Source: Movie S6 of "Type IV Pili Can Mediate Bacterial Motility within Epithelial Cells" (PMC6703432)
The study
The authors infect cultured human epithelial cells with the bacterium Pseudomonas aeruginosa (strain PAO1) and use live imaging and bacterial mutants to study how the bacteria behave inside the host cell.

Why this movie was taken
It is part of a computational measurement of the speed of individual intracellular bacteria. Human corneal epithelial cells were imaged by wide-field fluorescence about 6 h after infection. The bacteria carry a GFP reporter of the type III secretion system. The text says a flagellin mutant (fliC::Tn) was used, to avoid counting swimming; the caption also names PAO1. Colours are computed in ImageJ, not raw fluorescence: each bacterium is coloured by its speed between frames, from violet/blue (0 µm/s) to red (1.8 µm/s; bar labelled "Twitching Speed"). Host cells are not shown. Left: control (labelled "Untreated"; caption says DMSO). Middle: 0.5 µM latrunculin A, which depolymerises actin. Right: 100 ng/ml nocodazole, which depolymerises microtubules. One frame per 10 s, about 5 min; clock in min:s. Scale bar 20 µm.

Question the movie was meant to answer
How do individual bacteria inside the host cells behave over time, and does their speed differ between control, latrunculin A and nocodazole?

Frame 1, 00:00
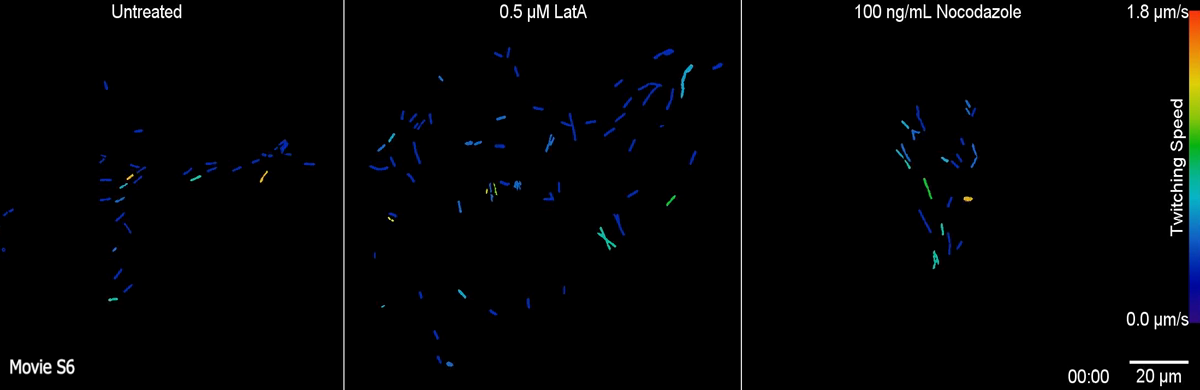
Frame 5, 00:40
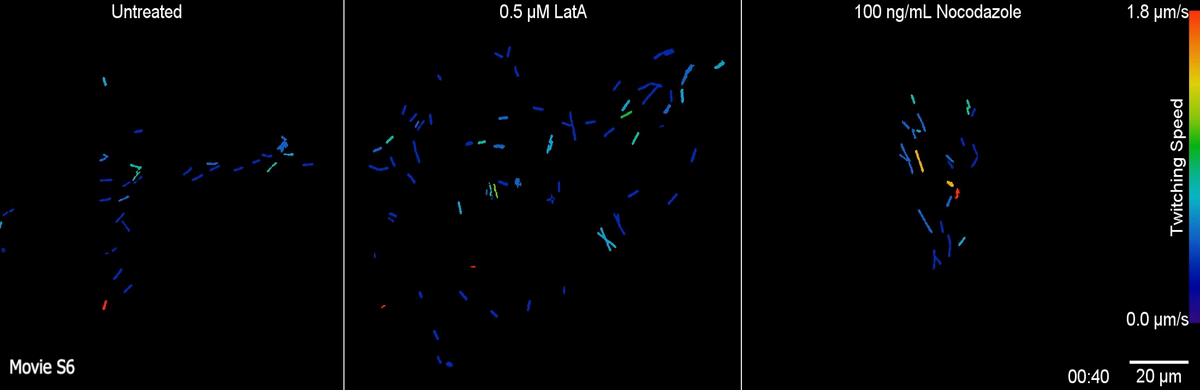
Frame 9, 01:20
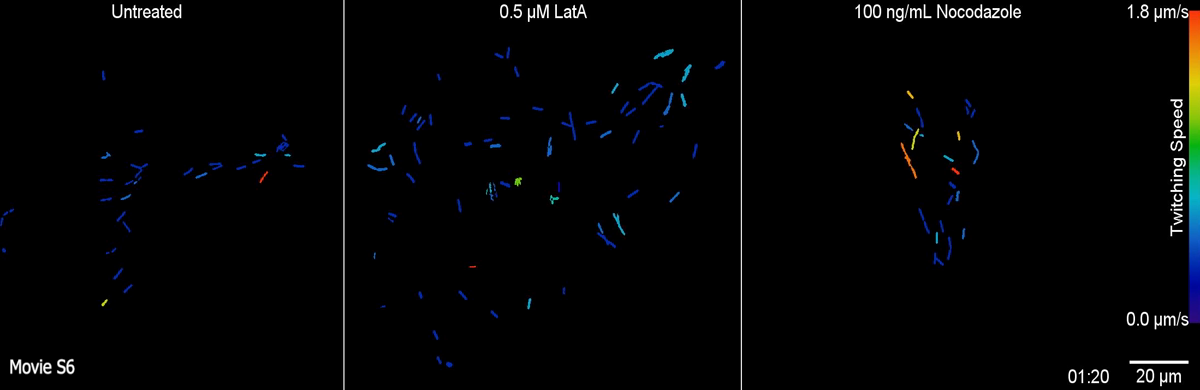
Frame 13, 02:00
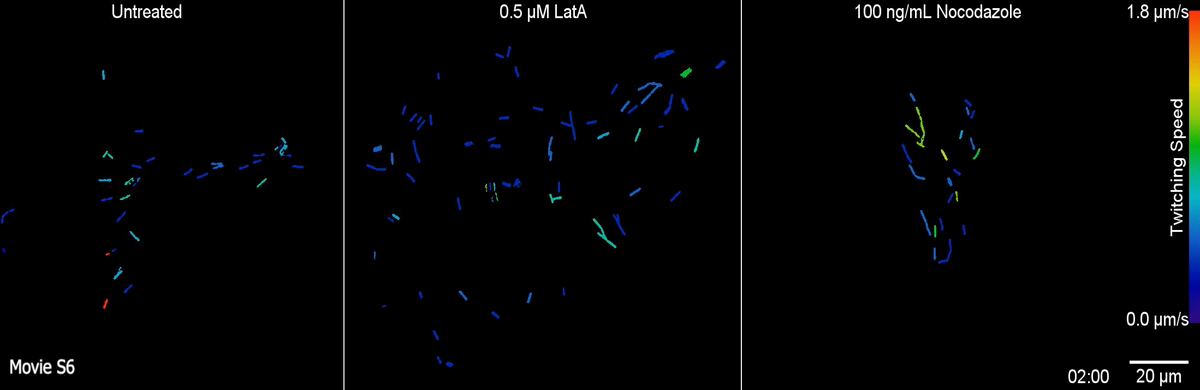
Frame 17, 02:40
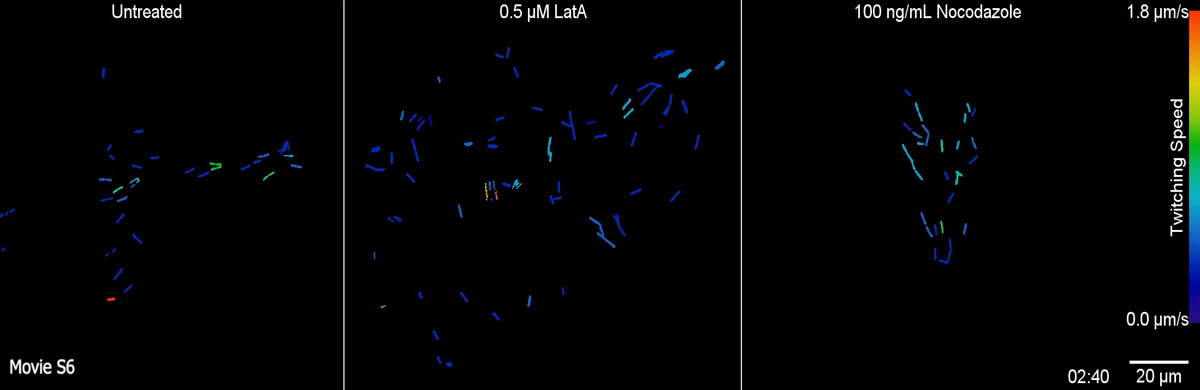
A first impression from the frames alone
Motility order follows expected host contractility: latrunculin lowest, control middle, nocodazole highest. The notes' displacement averages run about 0.025, 0.04 and 0.065 µm/s. It is established that depolymerising microtubules can release GEF-H1 and raise RhoA-driven contractility, whereas latrunculin removes the actin load-bearing network. A guess that joins these: actin is not the motor, but it may be the anchor against which retracting pili pull, so stiffer hosts give more productive retractions and softer ones more slippage. The latrunculin bacteria are also the most widely scattered yet the least mobile, so lack of room does not obviously explain their slowness. Crowding differences, few host cells and merging artefacts remain serious alternatives.

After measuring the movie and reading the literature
Drug ranking in one movie, mechanism unsupported
In this movie (one field per treatment) bacteria move least in cells without actin filaments and most in cells without microtubules, but the paper's pooled measurements put nocodazole below the control, and in a companion movie adding the actin drug to nocodazole did not abolish the movement, which speaks against host contractility as the reason.

Pseudomonas inside these corneal cells moves by pulling on type IV pili. The first reader saw least movement with latrunculin, more in the control and most with nocodazole, and proposed that pili pull better in a stiffer, more contractile host. The decisive tests, a ROCK or myosin inhibitor and a stiffness measurement, are not available, so the mechanism is untested; the nearest evidence goes against it.

The ranking itself is there, in one field per condition. Tracking gives mean speeds of 0.023, 0.035 and 0.054 µm/s, and per-track medians differ (71, 40 and 32 tracks). It survives drift correction, thresholds and restriction to isolated or single rods. It fails only among bacteria closer than 3 µm, where control exceeds nocodazole. Steps follow the rod axis and neighbours do not move together, so this looks like bacterial motility rather than a moving host cell. The colour bar reads about ten times too high over most of its range.

The paper's pooled result differs: control 0.074, both drugs 0.055 µm/s. The latrunculin slowing is therefore published, and the nocodazole increase is opposite to what was published. The displayed nocodazole field has a 90th percentile of 0.121 (interval 0.096-0.136), near the top whisker of the paper's nocodazole box. It is a high field, not provably outside the range. The pooled medians differ by a single measuring step of about 0.018 µm/s (inferred from the plotted values), so that contrast is coarse too.

Movie S5 (wild type, ten-minute steps, one field per condition) repeats the order by field, but not significantly by cluster: nocodazole against control is 2 versus 3 clusters, p=0.4. Its useful part is the field with both drugs. At 6:30-8:00 its 3 clusters keep 0.58-0.69 of their bacterial area in place, against 0.87-0.97 in 5 latrunculin clusters (p=0.036) and 0.51 and 0.69 with nocodazole alone. If nocodazole acted through actin-based contraction, latrunculin should have cancelled it. It did not in this one field; earlier, at 5:00-6:30, the field is too sparse to judge and nearer the control.

Sampling of fields is the best explanation (about 62%), with infection stage or host-cell health next: mobility falls with time in all four S5 fields. The ingredients of the hypothesis are known separately (PMC7399486; PMC10259483), and soft layers can also help crawling (PMC4263163).

Verdict: a true description of one movie, an unsupported mechanism, and a note that Movie S6 does not illustrate the order in Fig 2E. Many host cells per drug, single and combined, would decide.

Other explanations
1. Contractility/actin anchor, as proposed (about 4%). For: LatA slowest; nocodazole activates RhoA in another cell type (PMC7399486); faster twitching on stiffer gels (PMC10259483). Against: Fig 2E; in S5, both drugs together (3 clusters, kept 0.58-0.69) are more mobile than LatA alone (5 clusters, 0.87-0.97; 0 overlap, p=0.036) and like nocodazole (2 clusters, p=1.0) at 6:30-8:00. This holds at green thresholds 20-75 and with a flicker-tolerant measure, so the dimmer GFP of that field does not explain it. Limits: 1 field; cluster is not proven to equal host cell; that LatA abolished contraction there is assumed; at 5:00-6:30 the both-drug field is nearer control or unmeasurable (4 steps, 0.463 vs control 0.484, nocodazole 0.358).
2. Microtubule loss frees bacteria independently of actin (about 8%). For: nocodazole and both-drug S5 fields mobile. Against: Fig 2E; the authors say barrier removal should have raised speed and it fell; S5 nocodazole vs control clusters p=0.4.
3. Infection stage, host-cell health or space (about 20%). For: kept fraction rises with time in all 4 S5 fields; bacterial area in S5 nocodazole grows about 30-fold while LatA rises, then falls. Against: nominal times match.
4. Merging/crowding (about 4%). Merged objects do colour as one, but the order survives area matching, isolation and single-rod length.
5. Drift or bulk host motion (<1%).
Remainder unassigned.

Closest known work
PMC6703432 (source, opened) is nearest: same drugs, bacteria and cells; LatA slowing reported, nocodazole opposite to the movie.
PMC10259483 (opened): twitching faster on stiffer polyacrylamide, with a pilus-retraction model; same mechanical idea, extracellular gels.
PMC4263163 (opened): slingshot motion more frequent on soft shear-thinning brushes and helps crawling; partly the opposite expectation.
PMC7399486 (opened): nocodazole, GEF-H1, RhoA in MDA-MB-231 cells; no bacteria.
Left as new: only that the displayed fields rank differently from the pooled plot, and the S5 both-drug field. In the search results seen no paper tests host contractility on intracellular twitching.

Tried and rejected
Drift, collective motion, crowding, merging, threshold as sources of the order: none removes it. Flicker of dim GFP as the reason for high mobility in the S5 both-drug field: rejected by a half-threshold (hysteresis) measure at four thresholds. Density in S5: shifted-mask null applied. Dropped from my first version: the statement that the nocodazole field lies above the published whisker (its CI includes it), and any claim that S5 shows nocodazole above control by cluster.

